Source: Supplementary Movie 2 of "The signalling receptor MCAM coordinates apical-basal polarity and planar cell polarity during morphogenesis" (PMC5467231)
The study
The authors examine MCAM (also called CD146), a signalling receptor in the cell membrane, and the growth factor FGF4, in cultured human cells and in zebrafish and Xenopus embryos.

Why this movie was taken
It is one of the live-imaging chemotaxis assays. HEK293 cells expressing exogenous MCAM tagged with red fluorescent protein (red) sit in an Ibidi µ-Slide chamber, with FGF4 (10 ng/ml source solution) added to one side to form a gradient. Red shows where the tagged MCAM is; nothing else is labelled. Single panel, spinning-disk confocal, 60x lens, one frame per minute; the printed clock runs from about 0 to 2 h 09 min. Scale bar 10 µm. The direction of the gradient is not marked in the frames, and it is not stated how long before the first frame FGF4 was added.

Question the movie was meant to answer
How is tagged MCAM distributed in the cell over time in an FGF4 gradient, and does its distribution or movement have any relation to movement of the cell?

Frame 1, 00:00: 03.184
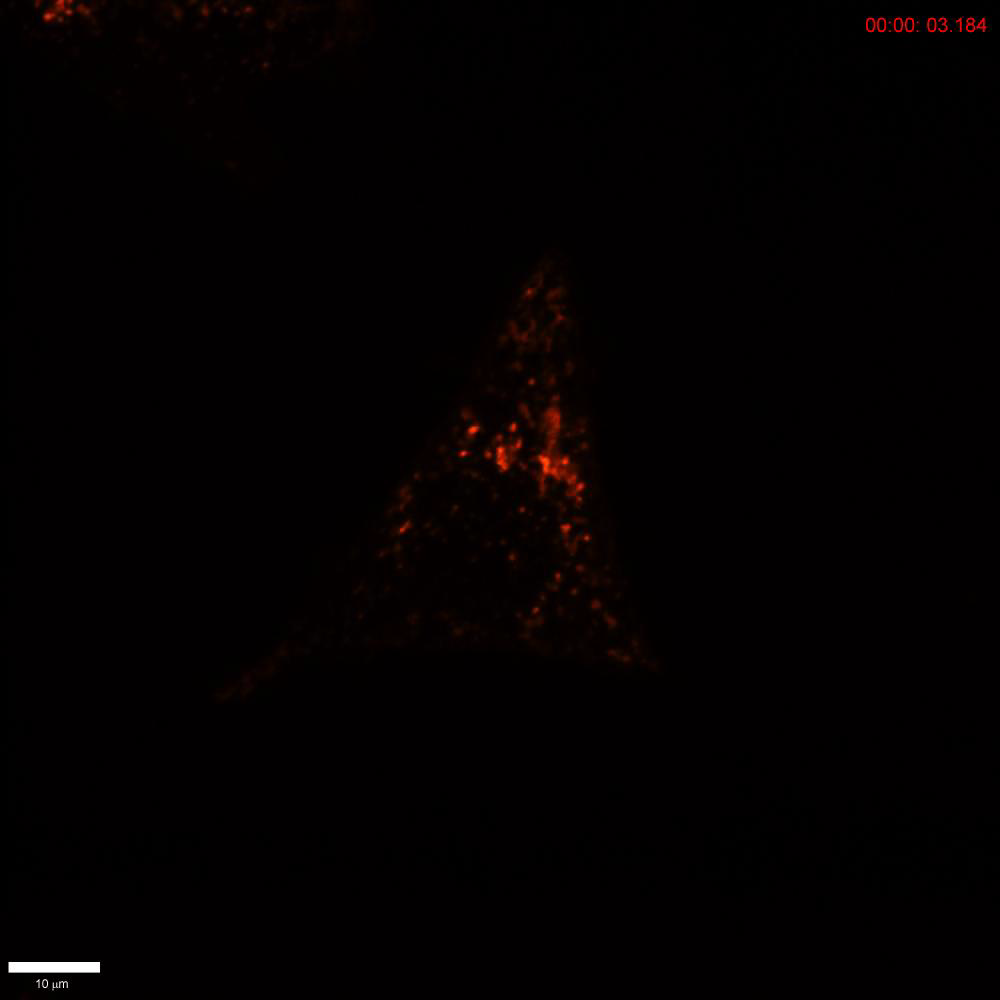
A single HEK293 cell is spread and anchored at three corners, and most of its detectable MCAM-RFP is in internal membrane rather than along its outline. MCAM is a single-pass immunoglobulin-superfamily receptor. It is made in the ER, passes through the Golgi to the plasma membrane, and is taken back up into endosomes for recycling or degradation, so one tag reports both surface and travelling receptor. In other migrating cells, MCAM gathers with actomyosin and membrane vesicles in a polarized structure at the rear. The experiment asks whether an FGF4 gradient biases this traffic, and whether the bias relates to which edge advances or retracts.

Here the receptor is already unevenly placed. Its brightest clusters crowd one side of a large, signal-poor region that is probably the nucleus, between it and the tapered corner, where Golgi and recycling endosomes might lie; no organelle marker confirms this. Scattered puncta, probably transport vesicles or endosomes, extend into that corner and along one flank, while the other two corners and the concave edge between them hold only faint signal. Part of a second expressing cell lies at the field's margin. One frame cannot show front or rear, and because FGF4 may already have been acting, this asymmetry is not an unstimulated baseline.

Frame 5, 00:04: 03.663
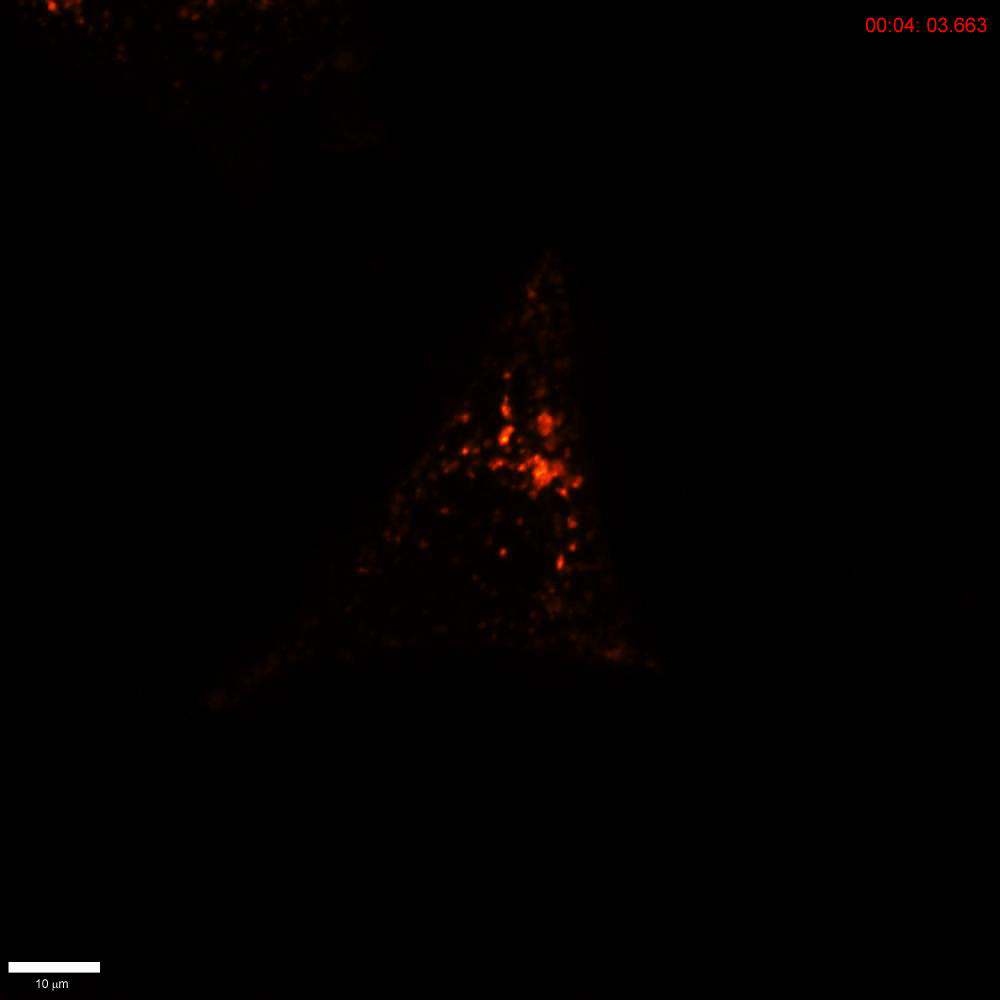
The cell is reshuffling its internal MCAM while its body stays in place: over four minutes all three corners remain anchored and the concave edge barely shifts. Individual puncta change position and grouping from minute to minute, too much to track one by one at this sampling, yet the main pool persists on the same side of the presumed nucleus. This suggests a maintained collecting region through which vesicles pass, probably by motor-driven transport on microtubules. A short file of bright puncta now points from this pool toward the tapered corner, as cargo sharing a track might, though neither tracks nor direction of travel are visible.

The pool's brightest part looks more compact, and puncta in the tapered corner have dimmed. Receptor may be gathering inward, but vesicles leaving the thin confocal plane would look similar. So far, MCAM traffic is active without any matching cell displacement.

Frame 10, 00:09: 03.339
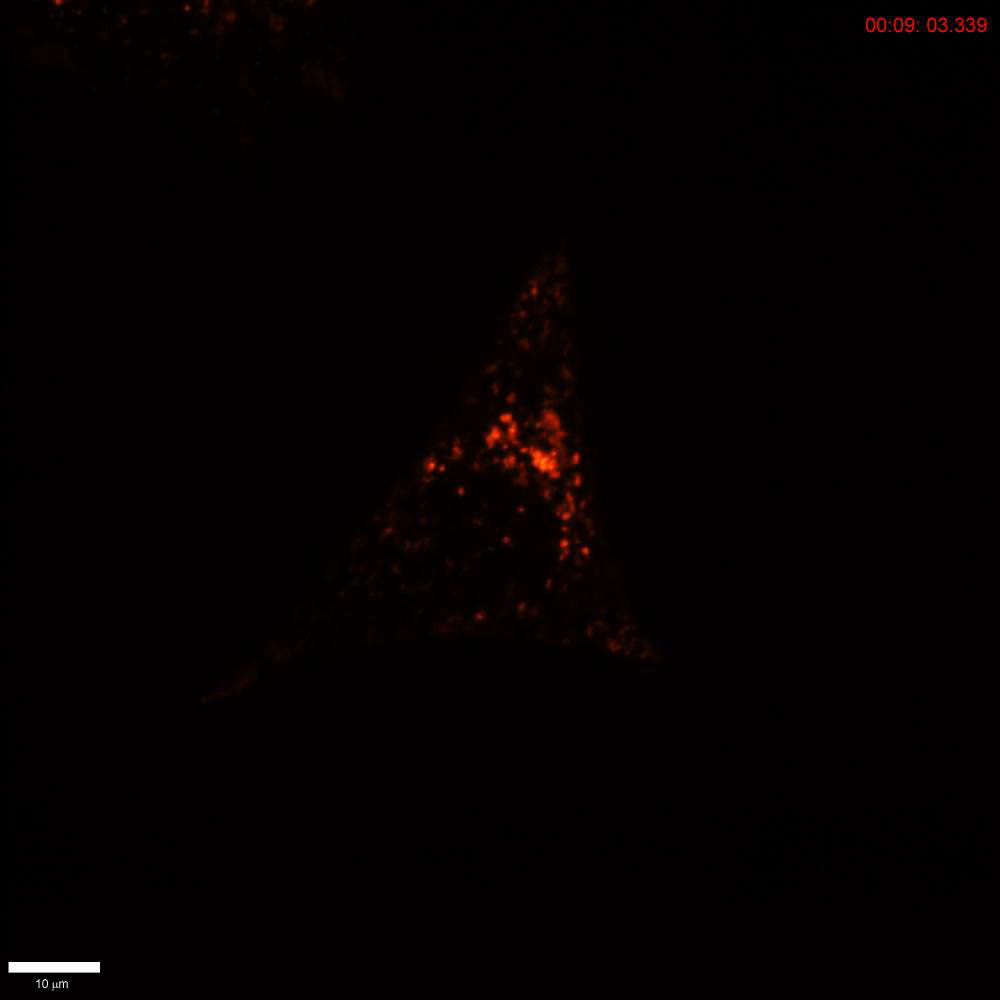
The cell continues to circulate MCAM through a stable internal pool without redistributing it to a new side. The bright cluster stays between the presumed nucleus and the tapered corner while its component clumps change shape and regroup every minute, as expected if membrane keeps entering, leaving and perhaps fusing there. The file pointing toward the tapered corner broke up within a couple of minutes, so it was a transient alignment. Puncta again populate that corner, which weakens the earlier suggestion of receptor gathering inward; movement in and out of the focal plane, or two-way traffic, fits better.

A beaded row along the flank beside the nucleus thins, then fills in again, probably vesicles using a recurring route around this obstacle. One punctum over the nuclear region barely moves, so not all carriers are equally mobile. All three corners hold, and the roughly 1 µm common shift of cell and pool could be stage drift, so no front or rear has emerged.

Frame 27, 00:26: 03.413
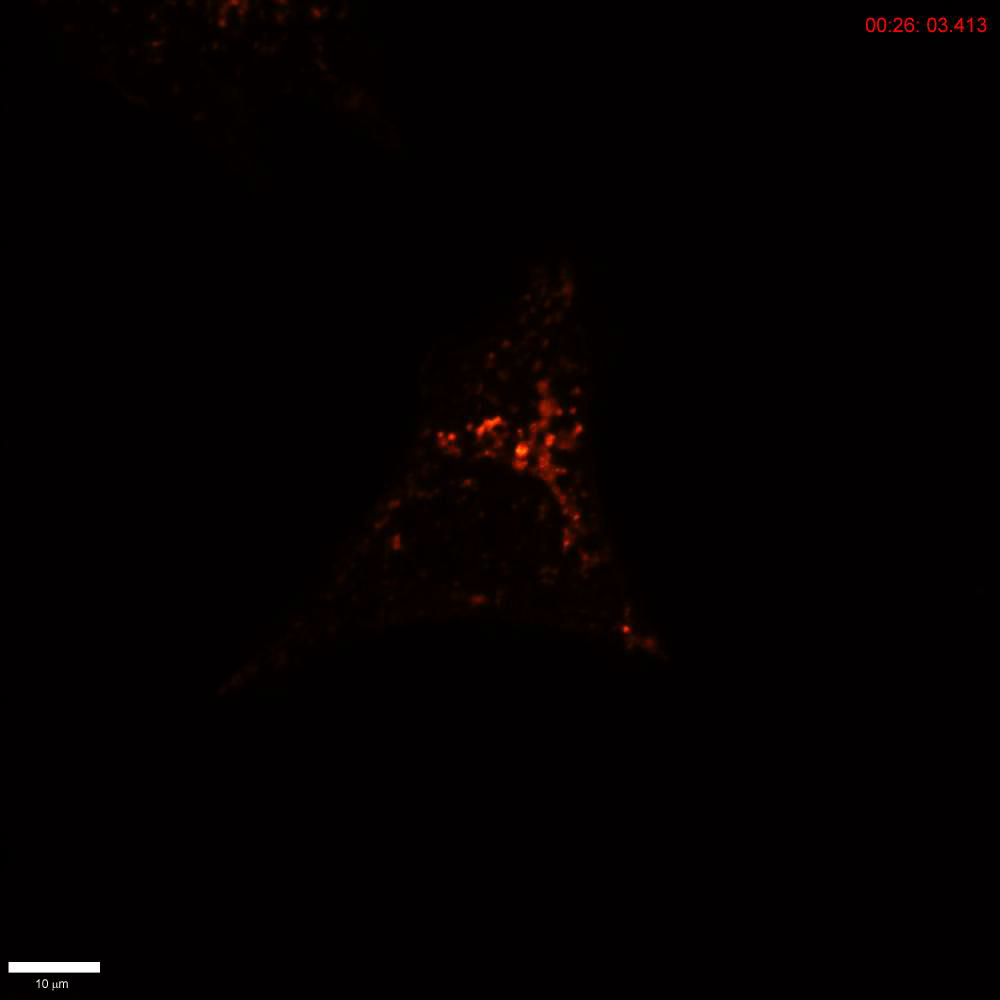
The cell has begun to remodel its outline after a quiet start. From about 20 minutes, a faint, nearly punctum-free margin bulges roughly 5 µm from the long flank beside the tapered corner, probably a thin lamella driven by actin assembly. Over the interval, the tapered tip blunts and withdraws about 2 µm, the thin opposite corner shortens similarly, and the concave edge creeps toward the nucleus. The third corner stays put, so drift cannot explain these changes; weakening adhesion and actomyosin tension could.

MCAM stays mostly internal, but its pool loosens from a compact cluster into a band curving around the presumed nucleus and reaching toward the bulging flank. The beaded route along the other flank now hugs the nuclear border almost continuously. A bright punctum near the anchored corner late on may be a carrier heading there. MCAM does not accumulate at either the bulge or the withdrawing edges, so receptor spread and shape change coincide without showing which leads, and net migration has not started.

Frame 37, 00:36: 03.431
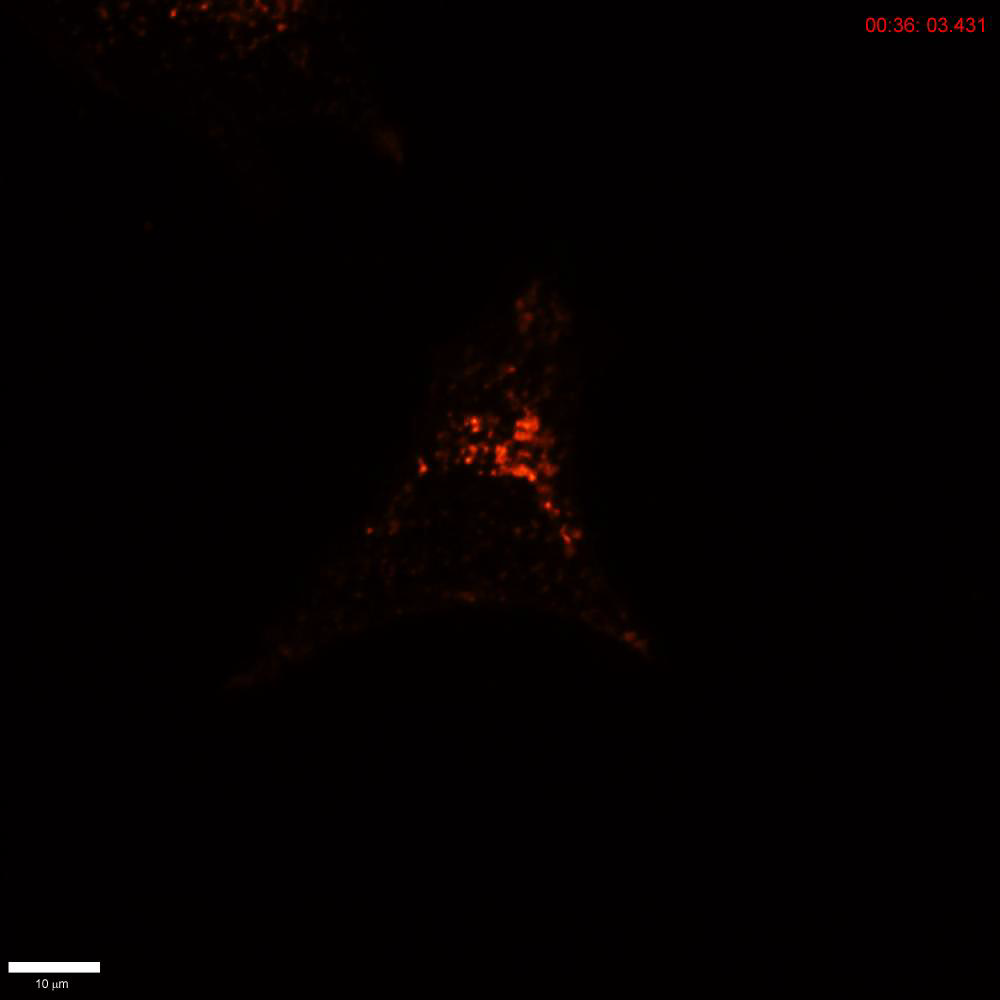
The cell now appears to be contracting rather than travelling. The tapered tip retreats another 2 µm or so, mostly after 31 minutes, and the previously steady corner draws in by a similar amount near the end. The other thin corner shortens slightly, and the concave edge moves closer to the presumed nucleus. Because these edges move inward from different directions, stage drift cannot account for them all; rising actomyosin tension or loosening adhesions probably could. The bulging flank persists as a faint, changeable margin but gains no clear ground, so no stable leading edge has formed.

MCAM's internal pool regathers from its curved band into a broad, dense cluster on the same side of the nucleus, while the beaded route along the flank persists. The earlier spreading was therefore reversible. Inward vesicle transport could rebuild the pool, but narrowing cytoplasm could also crowd existing carriers, and a focal shift could add brightness. No retracting edge acquires a lasting MCAM concentration.

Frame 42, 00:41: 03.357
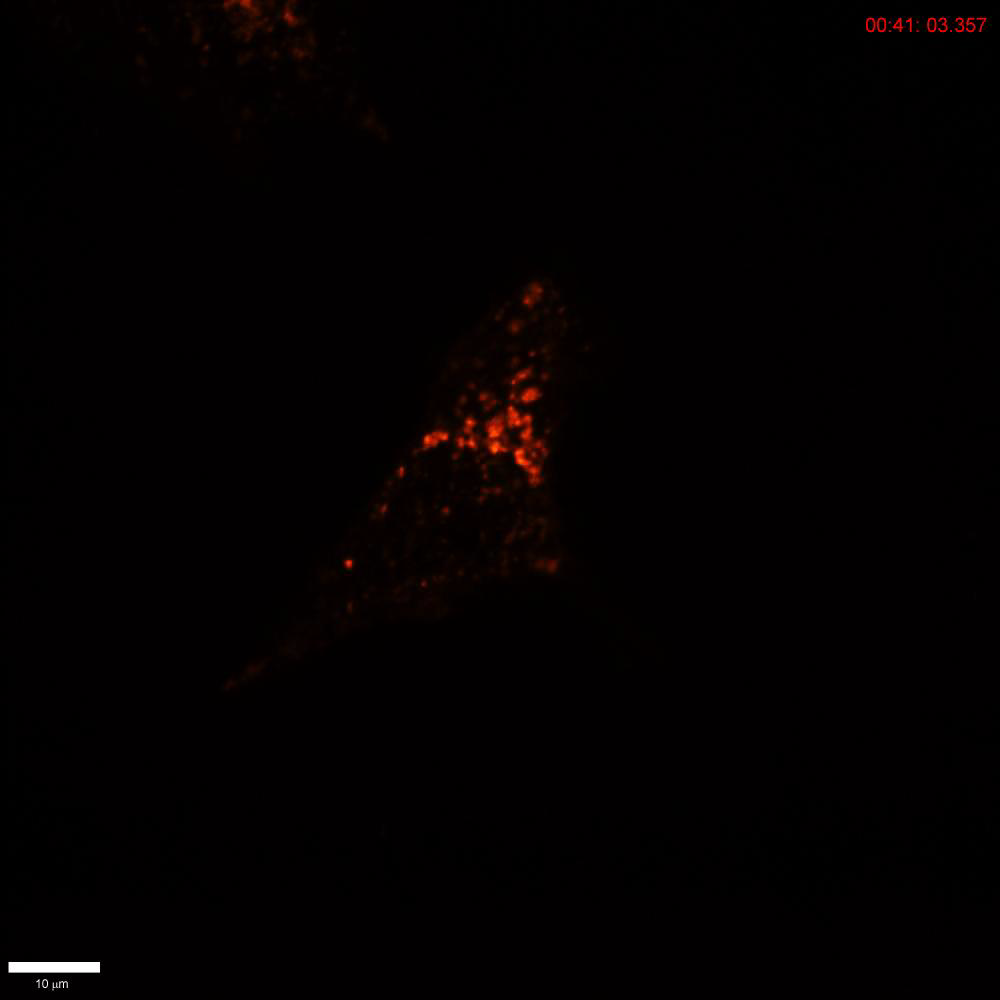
The cell has let go of one of its three anchorages. The thin corner at the end of the beaded flank creeps inward for two minutes, jumps roughly 6 µm in the next minute and 2-3 µm in the one after, then slows, for a total of about 12-13 µm. This slow-fast-slow course suggests adhesions giving way under actomyosin tension, followed by elastic recoil. From about 39 minutes a thin, faint strand of MCAM-bearing membrane still joins the recoiled corner to its old anchor site, as a retraction fibre would, so the body detached without taking all its membrane along. The other thin corner and the tapered tip hold, leaving the cell stretched mainly between two anchors.

The bulging flank straightens by the end, while a new faint, MCAM-poor lobe appears on the opposite side of the tapered tip, so protrusion has switched flanks instead of settling into a front.

A small MCAM cluster sits at the corner tip before it releases and is still there afterward, qualifying my earlier statement that no retracting edge holds receptor. It could mark vesicles linked to detachment, or receptor simply compacted by shortening. The main pool stays between nucleus and tapered corner, so most MCAM lies away from the retracting corner. One retraction does not establish a migration direction.

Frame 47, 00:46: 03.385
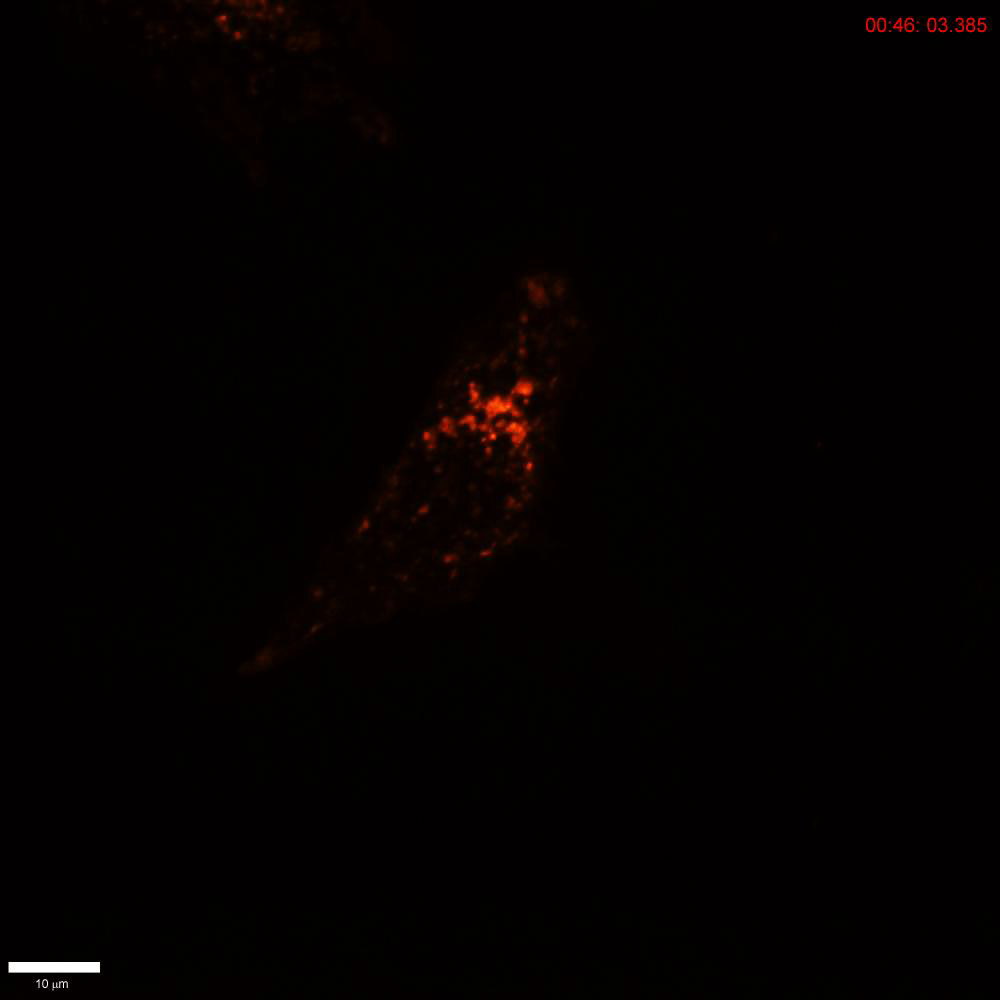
The cell is absorbing its released corner and settling into a spindle held between the tapered tip and the remaining thin corner. The freed corner rounds into the side of the cell, and the concave edge straightens and draws in by about 2 µm as tension probably redistributes along the long axis. The strand trailing from the corner thins near the cell but stays attached far out, leaving a faint MCAM-bearing remnant exactly where the corner had been anchored; this supports retraction fibres ending on old adhesions. The remaining thin corner creeps inward steadily by 2-3 µm without snapping, so its attachment may be slipping or renewing.

MCAM does not build up on the retracting edge itself: the small corner cluster disperses within a few minutes, favouring temporary compaction or local vesicles over a stable rear structure, though focal shift could contribute. Puncta instead line the rounded border beside the nucleus. The main pool draws together on its tapered-corner side, shifting about 2-3 µm the same way as the retracting edge, so it may be carried along with the collapsing cell body. This gives the cell a clearer axis, but the broadening tapered tip has not advanced, so its direction remains unsettled.

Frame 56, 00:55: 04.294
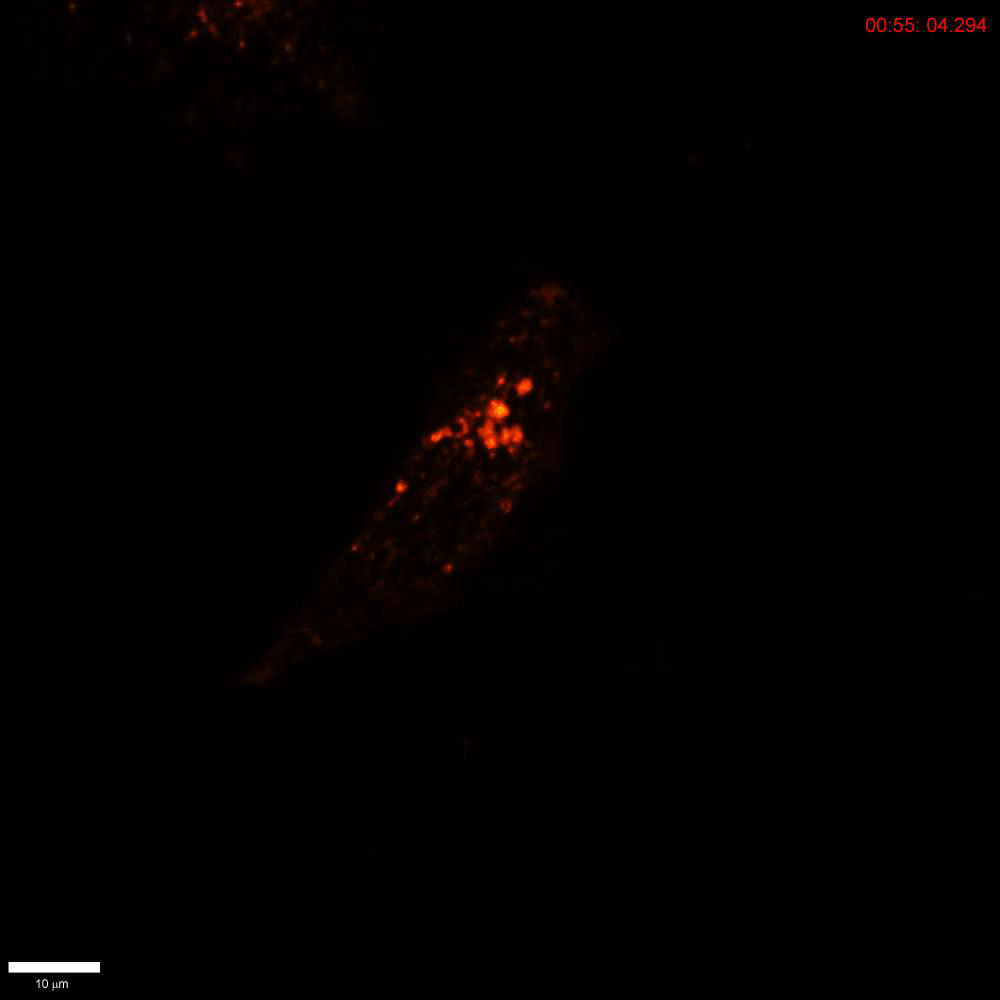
The cell keeps drawing in the flank where it let go while holding its two end anchors. Both ends shift by only about 1 µm, but the rounded side retracts a further 2-4 µm toward the nucleus and the spindle narrows, so contraction has become sideways, without migration. A faint MCAM-bearing remnant persists at the abandoned anchor site, a membrane trace on the substrate that the cell has not reclaimed.

The internal MCAM sorts into fewer, larger compartments. The pool is finely granular until about 49 minutes, then coarsens into separate bodies, the largest roughly 1.5 µm across. Endosomes could be fusing or clustering as they mature, though the confocal cannot separate one large body from packed vesicles. Monomeric RFP can stay fluorescent in lysosomes (PMC3931630), so some bodies could hold tag from receptor sent for degradation.

Puncta thin out along the border rounded by the earlier retraction, while a few bright ones persist on the opposite flank; focal change may contribute. A faint, punctum-poor margin flickers beside the tapered tip, and brief bulges appear along the rounded flank, probably exploratory protrusions that fail to stabilise. The pool still lies on the tapered-tip side of the nucleus.

